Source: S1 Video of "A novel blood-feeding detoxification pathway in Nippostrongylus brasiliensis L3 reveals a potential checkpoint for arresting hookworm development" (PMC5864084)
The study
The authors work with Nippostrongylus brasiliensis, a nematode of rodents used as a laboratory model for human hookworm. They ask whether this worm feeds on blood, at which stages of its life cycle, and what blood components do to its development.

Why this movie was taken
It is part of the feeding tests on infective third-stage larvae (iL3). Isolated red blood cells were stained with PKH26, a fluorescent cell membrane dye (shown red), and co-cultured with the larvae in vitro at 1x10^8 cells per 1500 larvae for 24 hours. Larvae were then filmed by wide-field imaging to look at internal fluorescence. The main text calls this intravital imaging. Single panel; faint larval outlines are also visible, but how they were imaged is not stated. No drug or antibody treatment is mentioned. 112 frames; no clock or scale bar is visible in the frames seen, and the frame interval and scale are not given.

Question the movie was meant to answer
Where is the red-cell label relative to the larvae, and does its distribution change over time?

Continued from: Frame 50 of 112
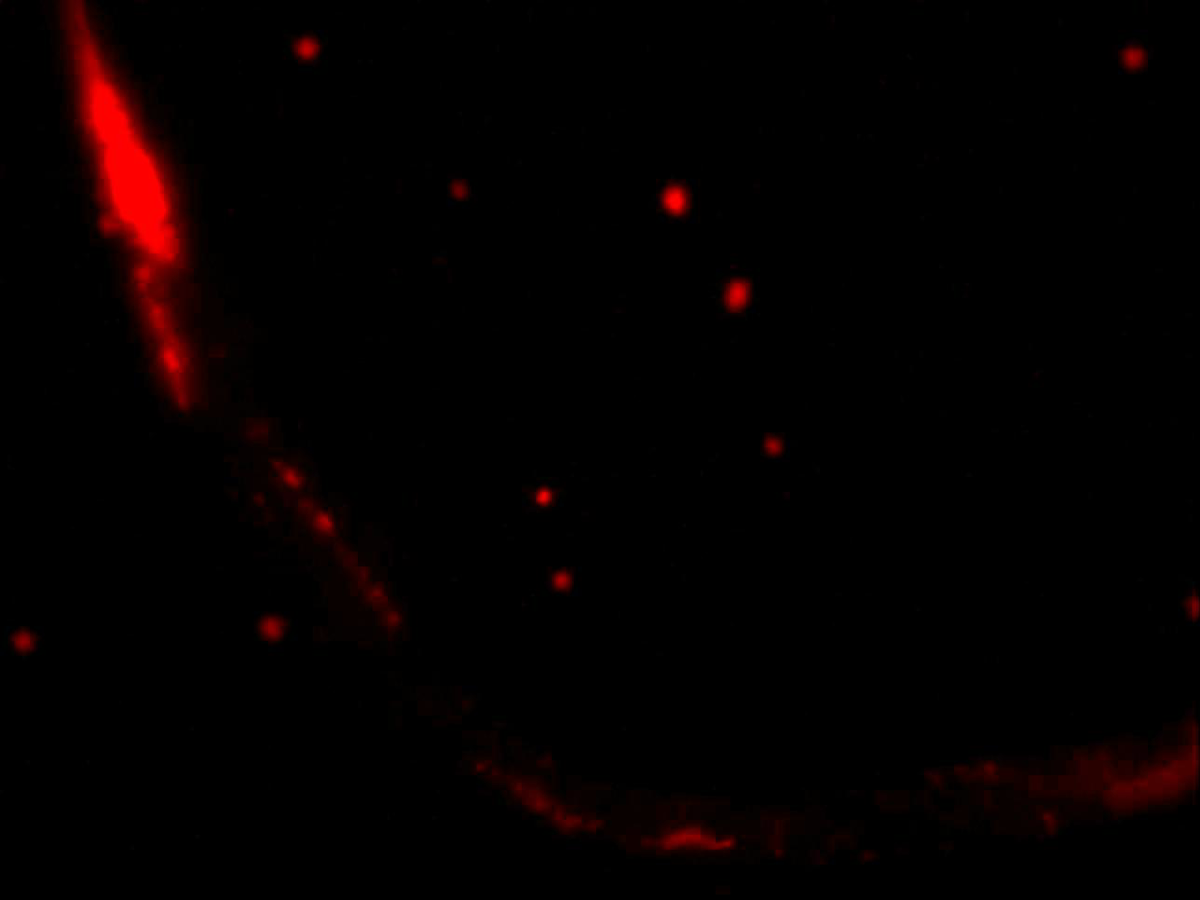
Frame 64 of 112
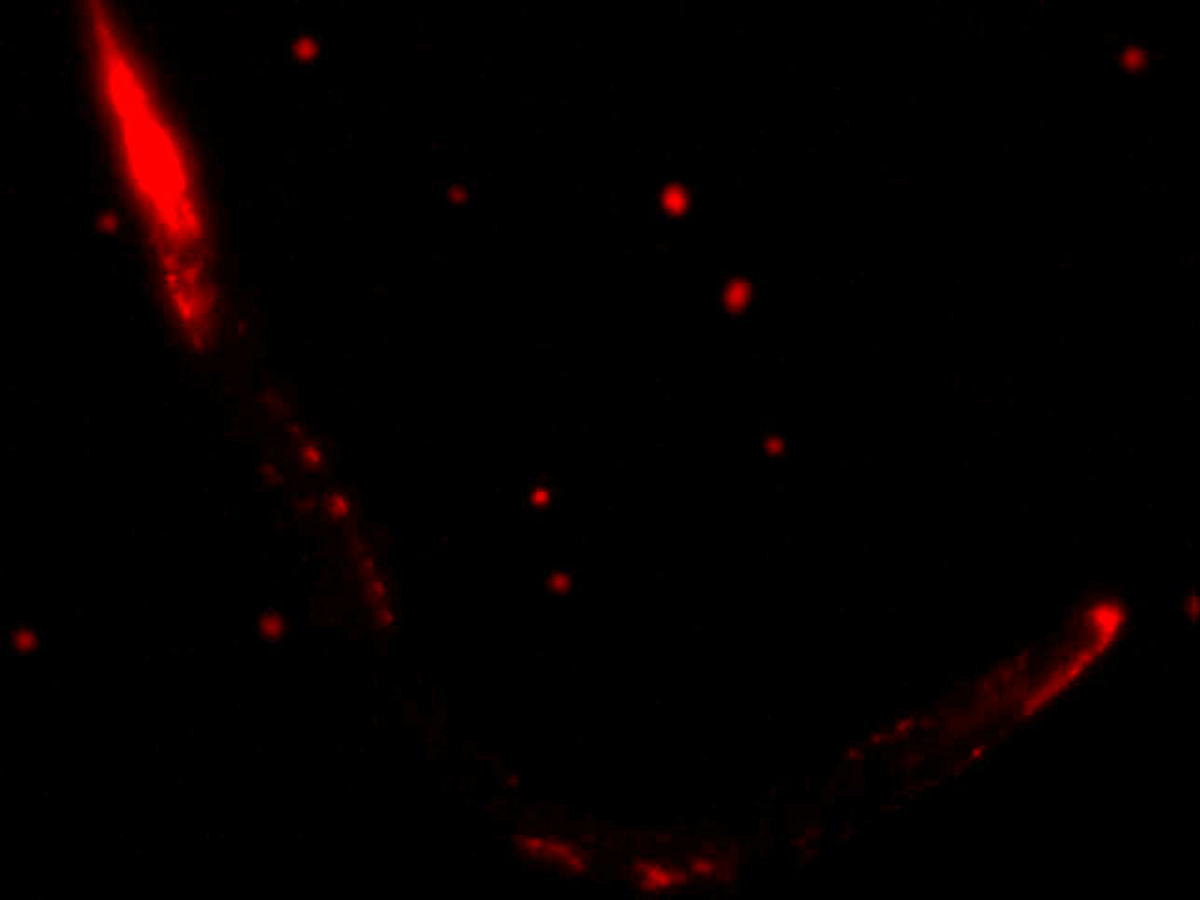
The larva tightens its U, drawing its far end into view and rocking it inward, mostly early, before small swings back and forth. Curvature is probably maintained by body-wall muscle on the inner side. Inside the bend the label regroups. The thin streak nearer the beads draws up into a short, brighter packet, and its bead-side end withdraws about one and a half body widths toward the blunt end, leaving only faint granules behind. The beads keep their pattern, so this is movement along the larva, most simply soft material gathering in a lumen.

The tip is blunt, with a bright cap, so it could be the head with label at the mouth, or dye trapped or stuck there. A bright line runs back from the cap along the outer body edge, while fainter granules follow both edges. That edge pattern fits cuticle, sheath or body-wall label better than a single packed gut lumen, so the label here may not all be swallowed material.

Behind the intense mass, the granular segment shortens and broadens, drawing back from the beads toward the mass. A soft packet may be compressed locally, or the body may have rolled. The neighbouring round cell separates as the mass rocks, confirming that it is loose.

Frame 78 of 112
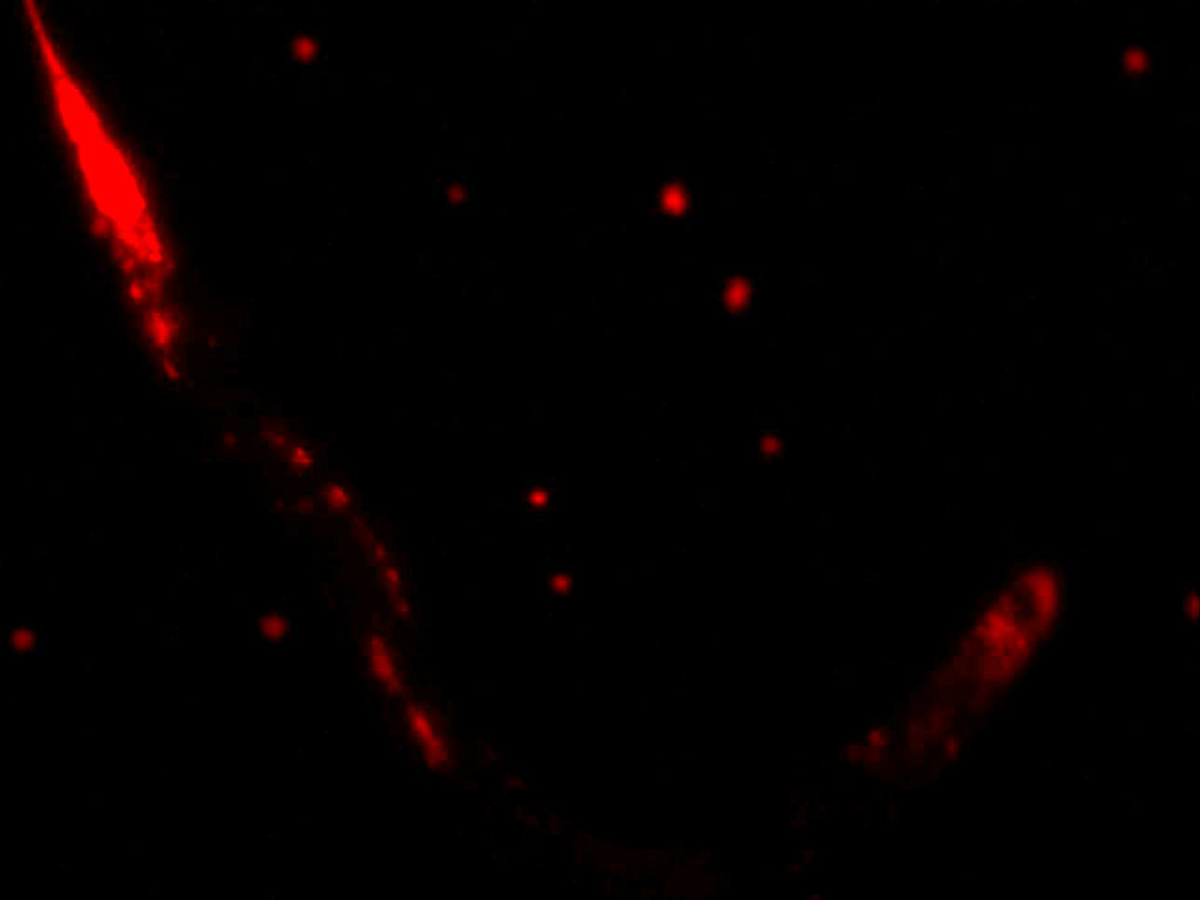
The larva's label now moves a long way in the opposite direction, the strongest evidence so far for transport inside a gut. The paired streaks start deep in the bend, well separated from the beads, then slip toward the intense mass by three to four body widths until they nearly touch the beads. Most of this happens in about three frames as the tip swings inward; slower steps follow. The beads and mass keep about the same separation, while the streaks end farther from the blunt tip, so bending or sliding of the whole body cannot easily explain it. Mobile packets in a continuous lumen fit best, whereas fixed surface label should not move this way. Body-wall contraction probably squeezes the contents along. In C. elegans, contraction of the rear body wall drives gut contents toward the pharynx, and contraction of the front then drives them toward the anus (PMC9492717). Gathering toward the blunt end followed by a rush away from it would resemble that sequence if the blunt end is the head. Ordinary bending could also do it, and this is not swallowing.

The tip's edge line becomes a rounded outline around a dark centre with granular label behind. The larva probably rolled, so the earlier edge pattern argues less strongly against internal label; label on the cuticle or a sheath remains possible there.

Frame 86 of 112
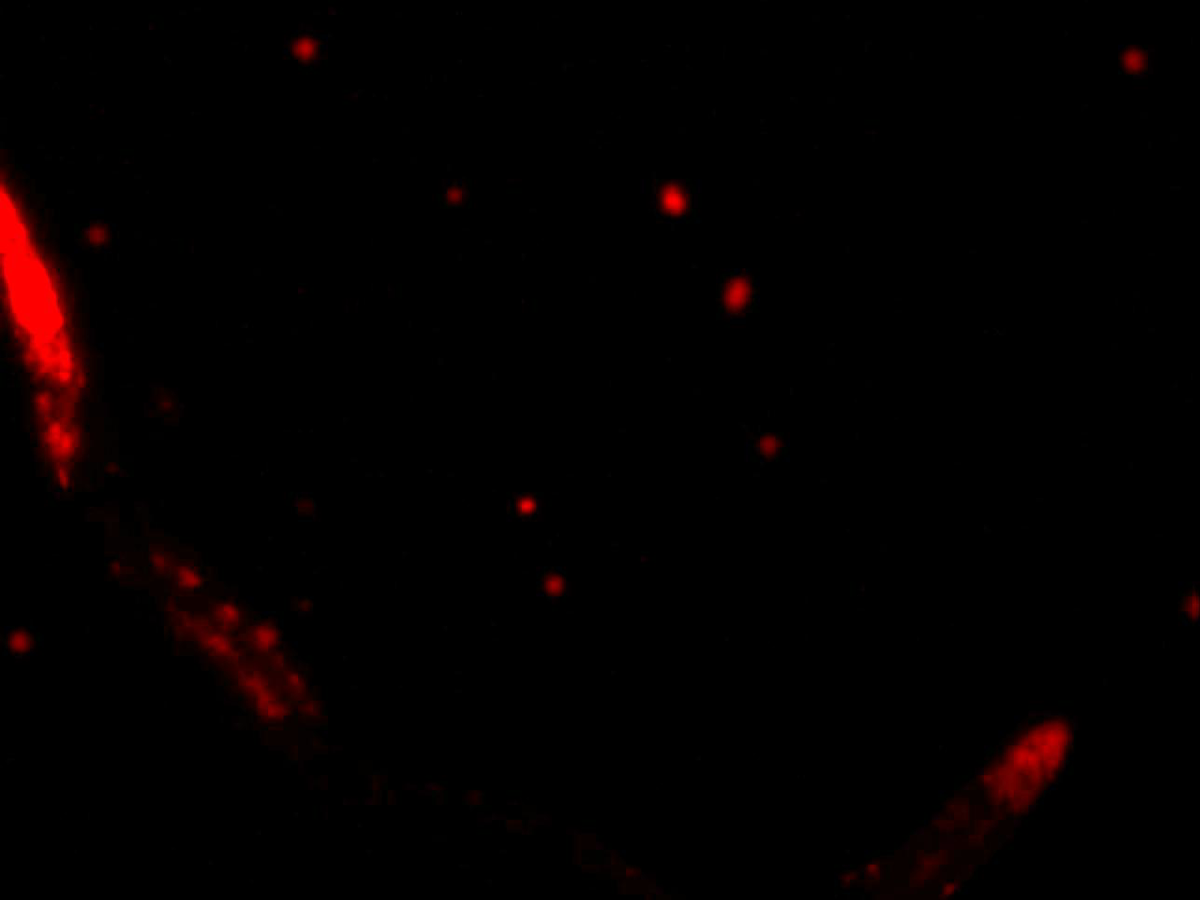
The streaks keep moving toward the intense mass and pass alongside the beads, ending in a parallel track. They advance gradually, then take a larger step as the bend straightens, while the bead row keeps its length and its distance from the mass. Rolling may help separate the tracks sideways, but hardly explains this lengthwise slip. Continued transport of soft contents is still plausible, perhaps squeezed by body bending. However, my single-lumen reading at frame 78 was too simple: one set may be in the lumen and the other in gut-wall cells, or they may ride on a sheath and body that slide past each other.

The body also swings outward and its blunt tip pulls back. The tip's dark centre fills in after a brief blur, more likely through tilt or focus than swallowing. One round spot among the beads sits where a free cell already lay, so it is probably a bystander beneath or above the larva.

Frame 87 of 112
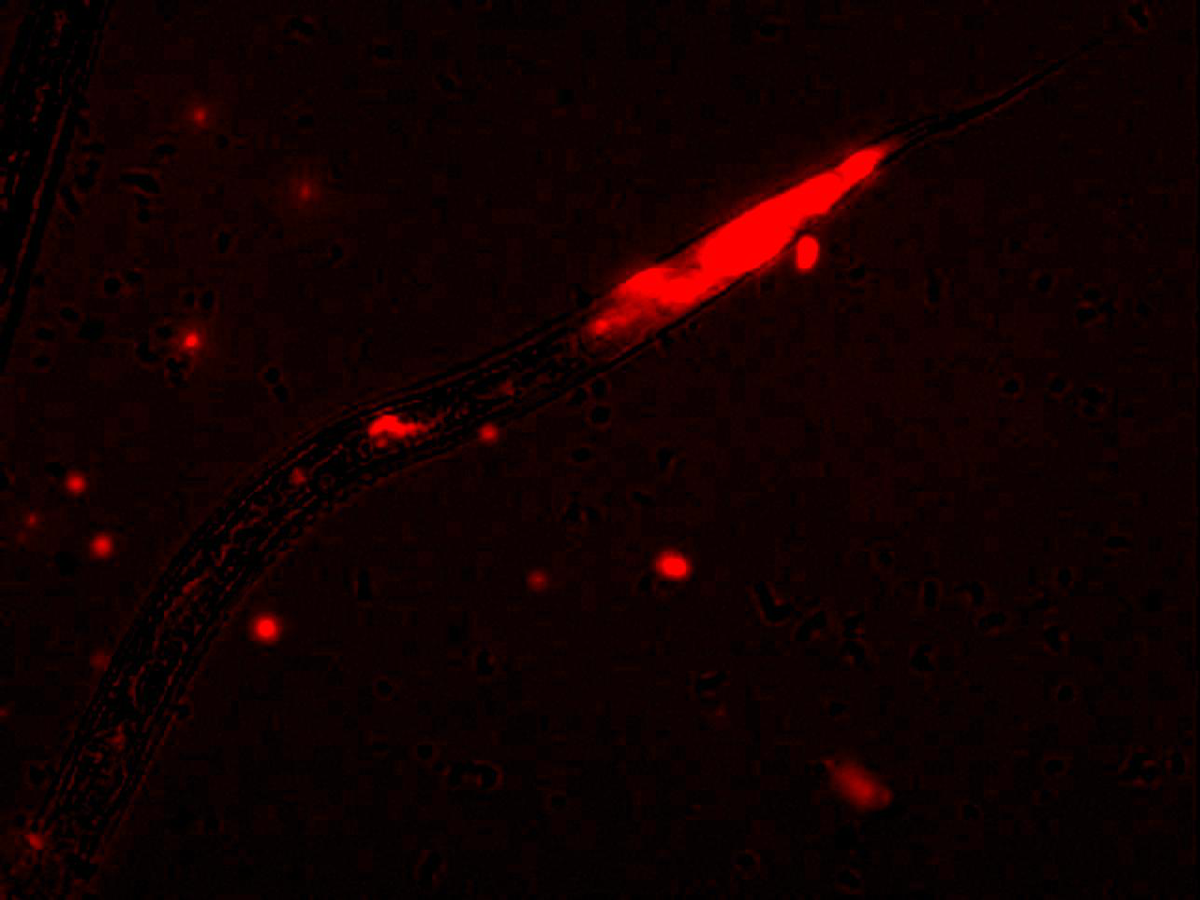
The recording cuts to a third field, so this pattern is not redistribution within the previous larva. Here the body walls are clear: PKH26 fills much of the body width just before a fine, tapering extension, with a constriction near that end and a granular fringe at the other. A smaller irregular packet lies between the walls further along. The similar masses beside a taper in the first larva support my guess that this is the tail end. Swallowed membrane may collect in the rear gut before the anus, as gut contents can in nematodes.

The stretch between deposits is nearly dark, as is the visible part of a second larva, arguing against uniform cuticle staining or gut autofluorescence. However, the mass is broad for a narrow lumen, and a faint rounded contour crosses the body at its inner edge. That could bound a gut packet, or be the larva's own end inside a loose sheath with label trapped beyond it. The round cell beside the mass lies outside the wall.

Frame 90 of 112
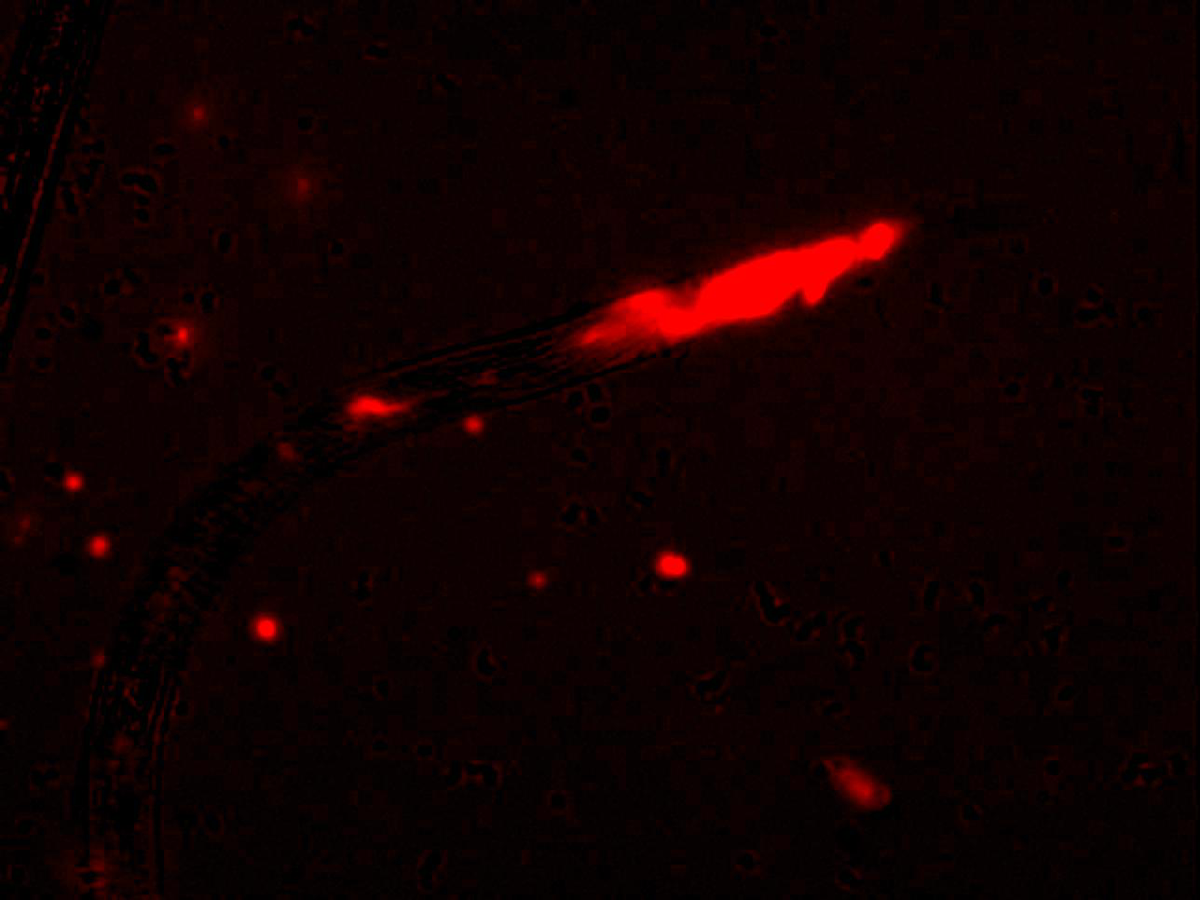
The larva gathers its gentle S into a deeper single curve, slowly at first and then in one faster step that swings the heavily labelled end toward the inside of the bend. Body-wall muscle on that inner side has probably shortened. The large mass and smaller packet swing together and keep nearly the same separation, so the body carries the PKH26-labelled material without clear gut transport.

The constriction sharpens and sets off a rounded terminal piece, perhaps because soft material is pinched as the end flexes, although tilt could also reveal it. The fine extension fades because that end has probably left focus. The blur hides the rounded contour too, so gut contents and label trapped in a loose sheath remain unresolved.

The round cell beside the mass is overtaken and nudged, ending as an apparent side lobe; this is contact or overlap, not uptake. A smaller spot just outside the wall, on the inside of the bend, shifts with the body, so it is probably pulled along or loosely stuck to the surface.

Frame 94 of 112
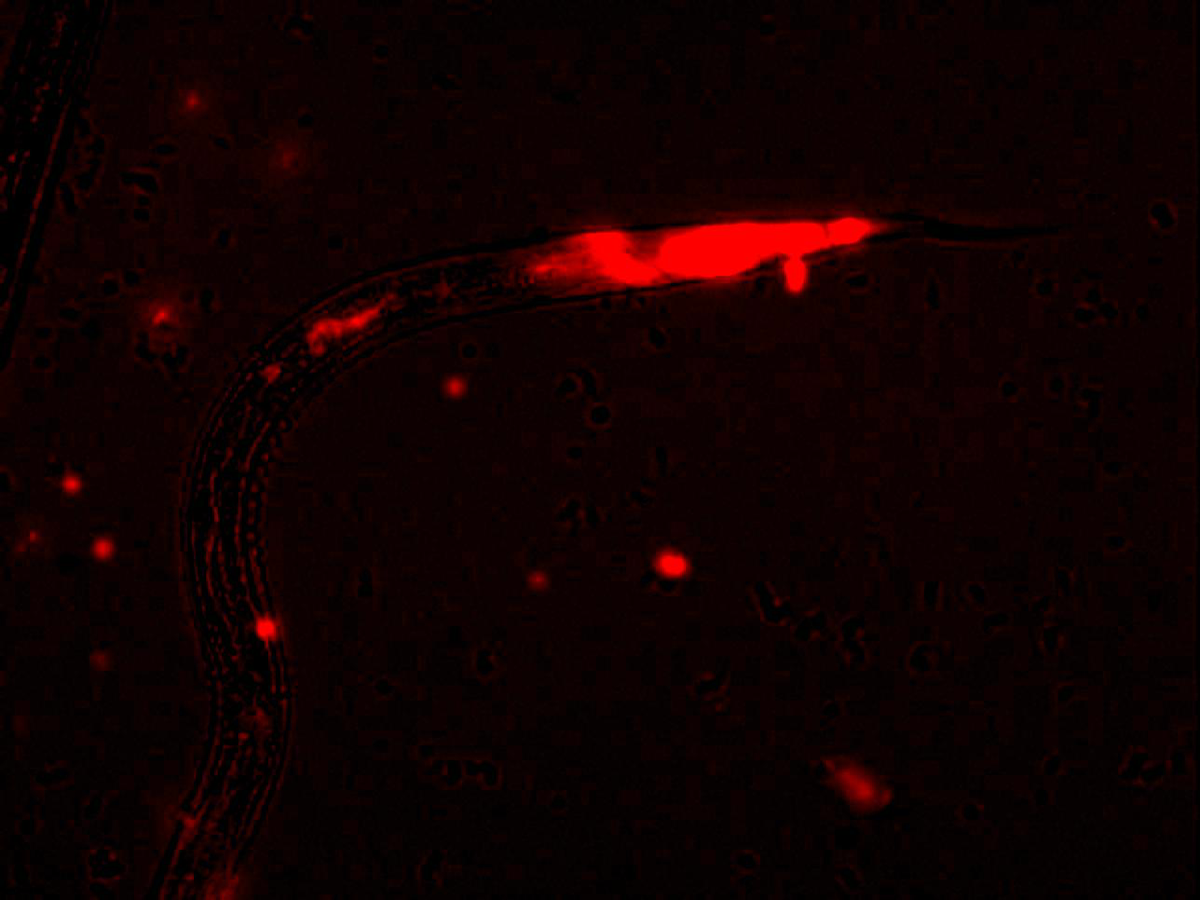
The larva deepens its bend just behind the smaller packet and adds an opposing bend further along, probably by contracting longitudinal muscle on opposite sides at the two sites. The middle of the body swings sideways over successive frames while the labelled end levels out, with little net sliding.

The large mass and packet keep their separation, so PKH26-labelled material is carried by the body without clear transport; a faint spot behind the packet draws slightly closer to it, which bending might explain. As the packet enters the bend it looks longer and more beaded, perhaps soft material deforming in a lumen, although it blurs midway. The fine extension returns, confirming it had only left focus. The mass fills the space where the walls converge, but this still does not distinguish rear gut from a loose sheath.

The side lobe, now clearly outside the wall, travels with the larva and is probably an adhering cell. The spot on the inside of the bend separates from the wall, so it was loosely held or merely nearby. Another cell stays put while the body sweeps across it, making a bystander look internal.

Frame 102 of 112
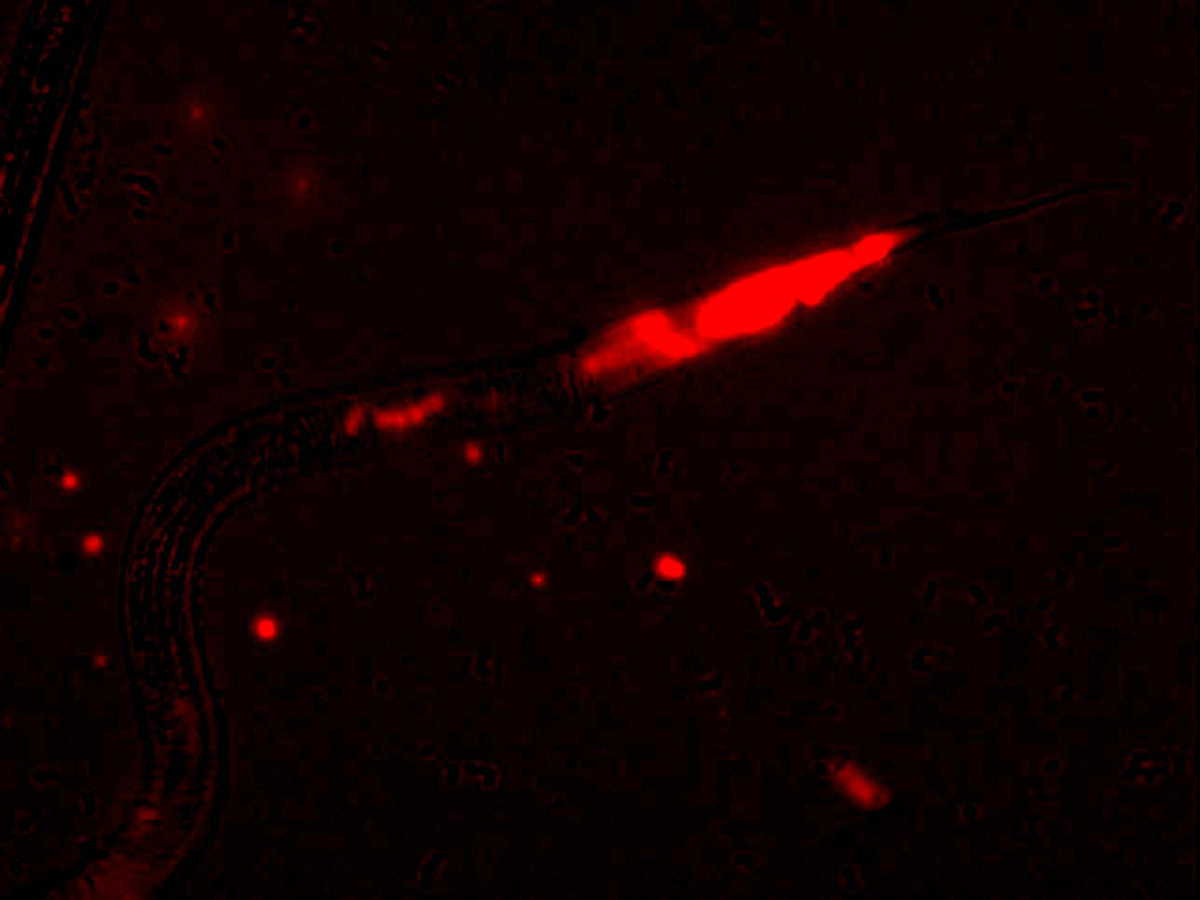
The larva swings its heavily labelled end outward and slides a short way toward it, after several frames of slight rocking; most of the movement is late and quick. The bend behind moves as the body follows, so longitudinal muscle is probably passing contraction along the body.

During this quick step the small packet slips nearly half a body width toward the large mass, and the faint spot behind it closes up on it. The mass keeps its length, and a dim dot lying between mass and packet stays at the same distance from the mass, so the whole body has not simply shortened. This is the first sign of transport in this larva, and it fits soft material squeezed along a lumen. The packet also stretches into beads on leaving the bend. One bright spot that seemed inside the body stays put as the larva moves off, confirming a bystander.

The body now kinks where the mass begins, and fine transverse lines mark that junction. They could be cuticle wrinkles, but they strengthen the possibility that the larva's end lies there, with label trapped in a loose sheath beyond it. The adhering cell merges with the mass's outline, more likely by rolling or overlap than by uptake.

